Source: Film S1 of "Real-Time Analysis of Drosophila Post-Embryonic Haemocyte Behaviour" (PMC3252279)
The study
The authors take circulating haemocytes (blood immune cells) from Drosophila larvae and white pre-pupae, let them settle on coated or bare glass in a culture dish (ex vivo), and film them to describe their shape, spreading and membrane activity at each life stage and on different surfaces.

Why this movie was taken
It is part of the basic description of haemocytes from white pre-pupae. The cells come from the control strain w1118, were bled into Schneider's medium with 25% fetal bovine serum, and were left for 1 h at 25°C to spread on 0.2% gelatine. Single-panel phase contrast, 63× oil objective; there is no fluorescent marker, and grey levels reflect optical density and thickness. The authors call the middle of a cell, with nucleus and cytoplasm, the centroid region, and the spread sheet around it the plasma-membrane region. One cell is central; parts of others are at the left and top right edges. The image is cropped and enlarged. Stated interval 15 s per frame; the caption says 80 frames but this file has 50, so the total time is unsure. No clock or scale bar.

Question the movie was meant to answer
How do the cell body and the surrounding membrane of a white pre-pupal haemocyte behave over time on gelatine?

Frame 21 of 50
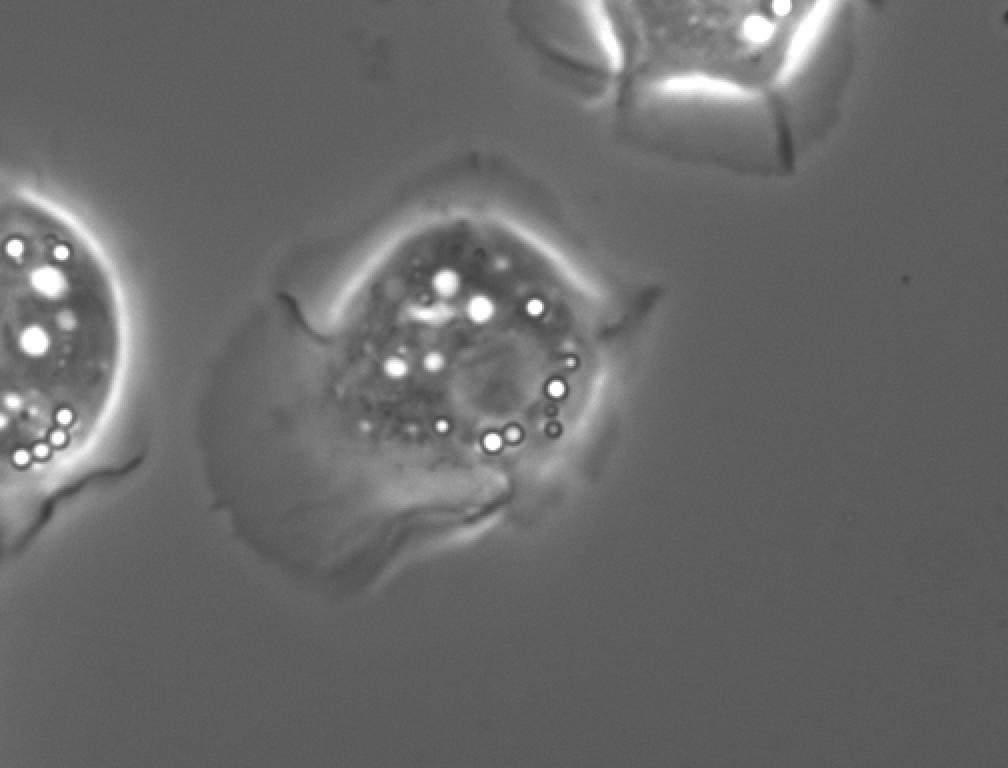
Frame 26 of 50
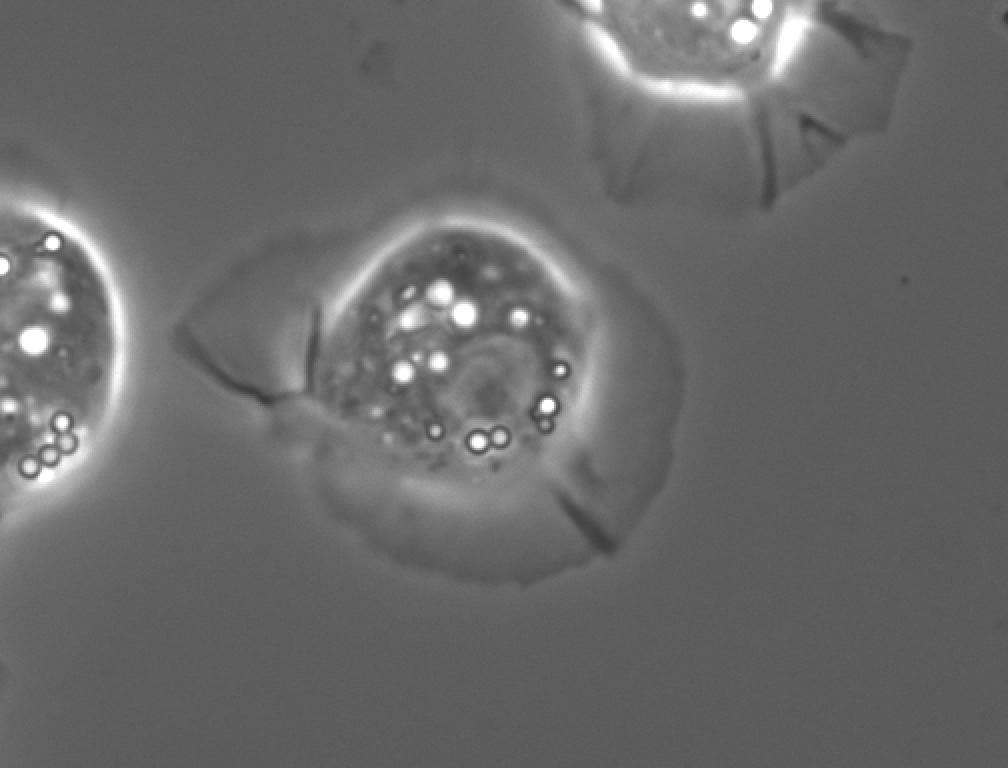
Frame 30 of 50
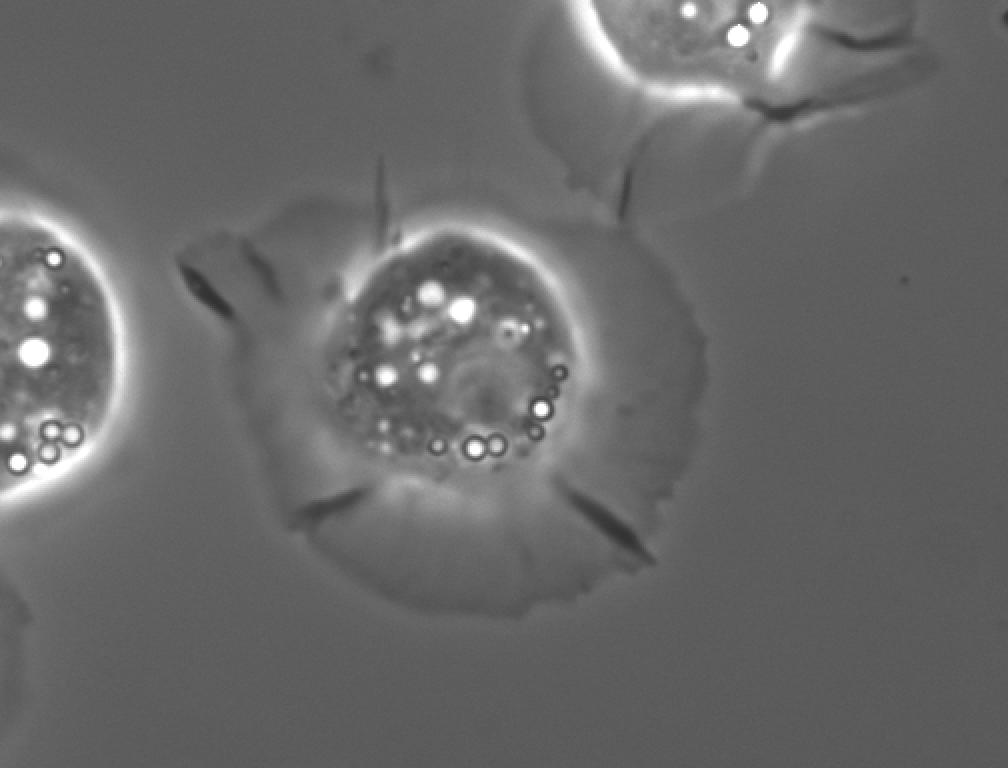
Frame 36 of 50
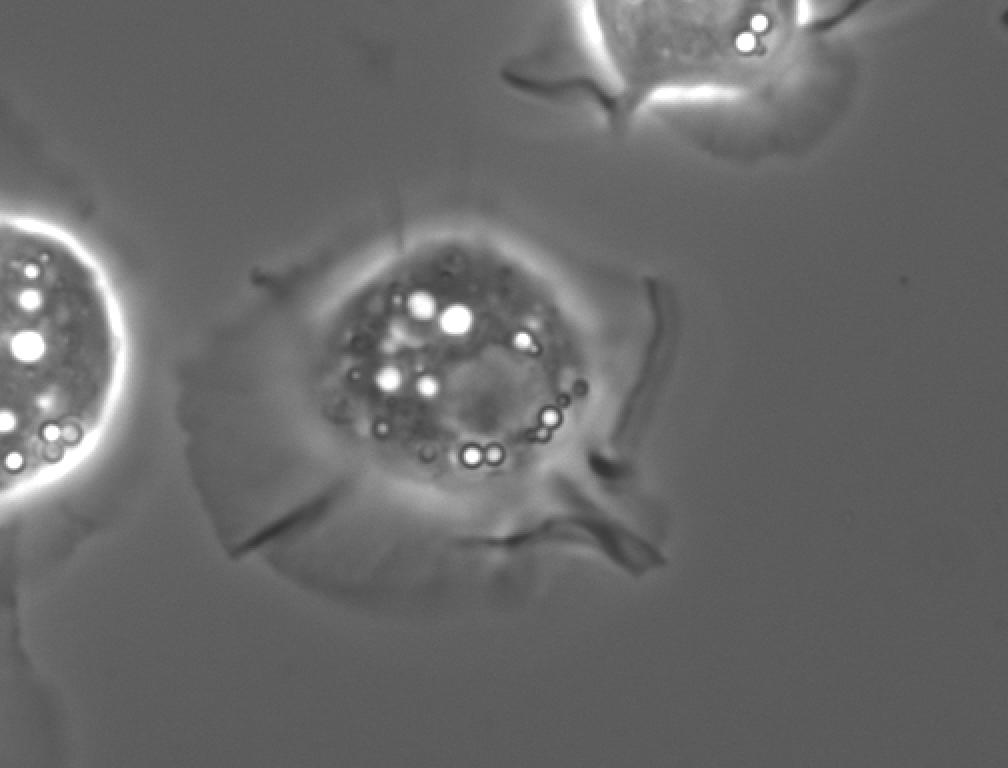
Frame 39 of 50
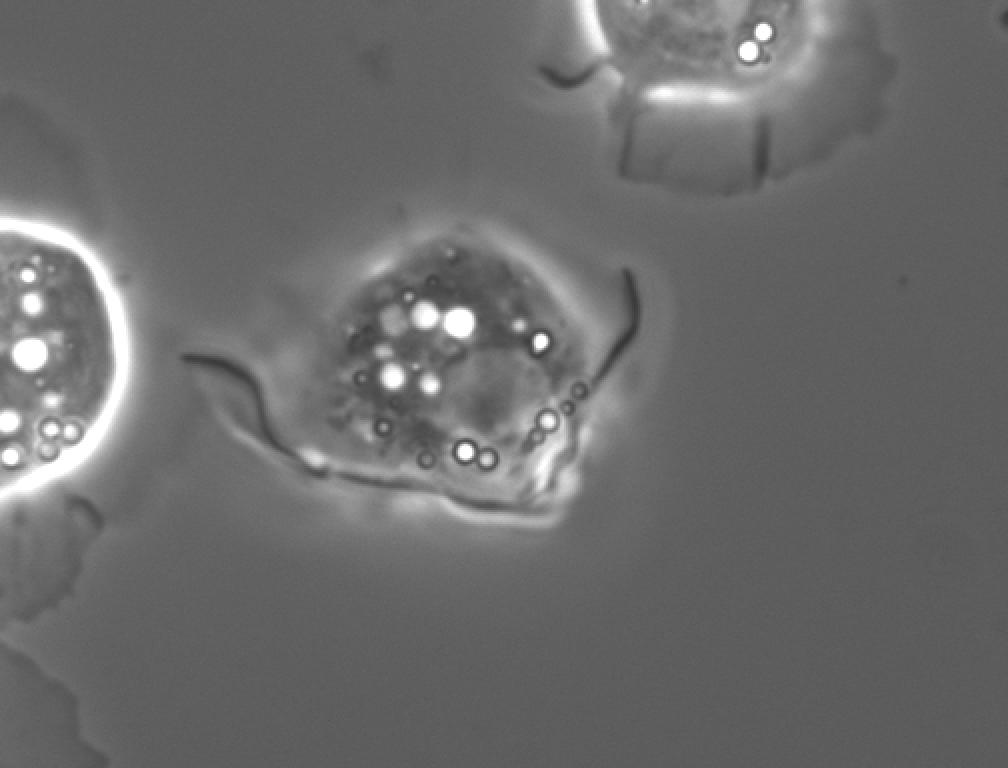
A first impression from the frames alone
A trapezoid-shaped lamella framed by two ridges is rebuilt at the same place after a full sweep. Seen: in frames 21-27 the neighbour holds a trapezoid sheet between two ridges, above a straight segment of cell body. A fold sweeps this sector in frames 29-36. By frames 39-45 a very similar framed sheet stands at nearly the same position, above the same flat body edge. Inference: ridge positions may be remembered, through persistent adhesions left on the gelatine, corners in the cortical actin, or a substrate feature. This goes beyond the notes' view of ridges as disposable compression folds.

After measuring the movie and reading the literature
Blood-cell skirt refolds near a lasting body edge
After a fold wipes away part of one fly blood cell's thin skirt, a crease comes back near, but not exactly on, its old place beside a side of the cell body that stays flat; across the two normal cells measured, creases return to old places no more often than chance.

No test here can show what places a ridge: there is no adhesion or actin marker. The tests that could be run on the two normal cells came out against positional memory, so the claim is narrow: in 1 neighbour cell, 1 sheet sector creased again near its old place after a fold cleared it.

That cell is a stationary white pre-pupal haemocyte whose thin sheet is crossed by folds travelling right to left (f10-17, f30-35). Its right ridge stands at 61-68° in f18-28, is nearly gone in f32-37, and is back at 68° by f38; an earlier ridge stood near 70° in f4-10. Three appearances therefore fall within about 8°. They lie side by side over about 25 px, not on one line, and each ridge slides as far in its own life. The left ridge was not cleanly lost and rebuilt: its later version arose where the sweep stopped. The second sheet is narrower, 52° falling to 43° and 35°. The flat body edge was present in 50 of 50 frames, so it was not rebuilt either.

Ridge births across all tracks are no closer to old ridges than random ones (11 tracks, p=0.78; central cell 27 tracks, p=0.53), and zero-shift preference is lost at 9 or more frames in both cells. Births fall near an end of the flat edge in 5 of 11 tracks against 2.4 expected, p=0.07, weakening to 3 of 7, p=0.17, when fold-made tracks are dropped. A lasting facet that biases creasing remains my preferred reading, but it is inference; at f37 the new ridge began away from a blurred corner.

Evidence the other way comes from the mutants. Strong ridges restart within 8° of old ones in 9 of 15 tracks in a Rac1 cell and 8 of 15 in a Rac2 cell, more than two null models give, and the Rac1 cell reuses one edge site five times. The result varies with threshold and centring, a faded ridge counts as reborn, and the Rac2 cell's shift test disagrees. With one cell per genotype it is a lead.

The paper plots radial kymographs and migration tracks, never ridge position. The nearest opened work couples adhesion growth to sheet cycles in fibroblasts. I found no report of ridge recurrence in haemocytes in a limited search. Interest is low.

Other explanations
1. Coincidence plus selection of a look-alike pair (about 25%). For: tests (a)-(c) in S1. Against: three appearances within about 8°; recurrence in the two mutant cells.
2. Lasting adhesion on the gelatine or cortical memory (about 20%). For: new right ridge starts out in the sheet (f37); S5 ridges restart at about 352°, 5°, 357°, 347° and 349° at one edge site (5 strong tracks; images); births within 8° of an ended ridge's birth in 9 of 15 strong tracks in S5 (p=0.004-0.007) and 8 of 15 in S6 (p about 0.02), centred annulus, including a null that keeps coarse density. Against: 2 of 2 normal cells fail; ridges slide 7-15° in one life; weaker-ridge threshold in S5 gives p about 0.2, and one shifted centre in S6 gives 1 of 8 (p about 0.8). A ridge that merely fades for 3 frames also counts as a rebirth, so these tests do not show rebuilding after a sweep.
3. Visible gelatine texture or debris (about 5%). Against: averaged largely clear frames have residual SD 0.50 against 0.46 expected from noise, with no line at the ridge. Marks invisible in phase contrast are not excluded.
4. Drift, splicing or repeated frames: rejected.

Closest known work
NEAREST OPENED: PMC4167701 (passages). Spreading fibroblasts: filopodial shaft adhesions grow or disassemble with local cycles of lamellipodium advance and retraction. Same: radial structures in a cycling sheet. Differs: labelled adhesions followed within one life, mammalian cells; no return after a sweep in the passages read. Left as new: the descriptive point that a ridge can return near its old angle after a travelling fold, in one haemocyte.
PMC3237434 (passages): fibroblasts on square adhesive islands put focal adhesions and new lamellipodia at corners. Same: geometry fixes where the edge acts. Differs: imposed shape, protrusions not ridges.
PMC3863427 (passages): related haemocyte study; white pre-pupal cells protrude and retract at varied angles with multiple ruffles; ridge position not discussed in passages read.
PMC3305346 and PMC3206032 (abstracts only): travelling curvature waves in Dictyostelium, and adhesive F-actin waves; not opened.

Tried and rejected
- Exact reuse of the ridge line: rejected.
- General ridge memory in S1 cells: not supported. One S1 setting of ten reached p=0.02 (uniform null; 0.06 with the density-keeping null), the others did not.
- Cycle-average maps: correlation at zero shift 0.16, -0.02 and 0.14.
- Ridges tied to the ends of the flat edge: suggestive only, p=0.07, then 0.17 without fold-made tracks.
- First S5/S6 kymographs: off-centre annuli cut the cell bodies, so their strong zero-lag values are discarded. Recentred: S5 rank 1-2 of 72 with small r (0.04-0.07); S6 loses zero-shift preference beyond 13 frames, which disagrees with its birth test.
- Automatic tracks such as neighbour f11-36 join a fold to a ridge; sector maxima were used for timing.
- Visible substrate mark, drift, repeated frames: not supported.

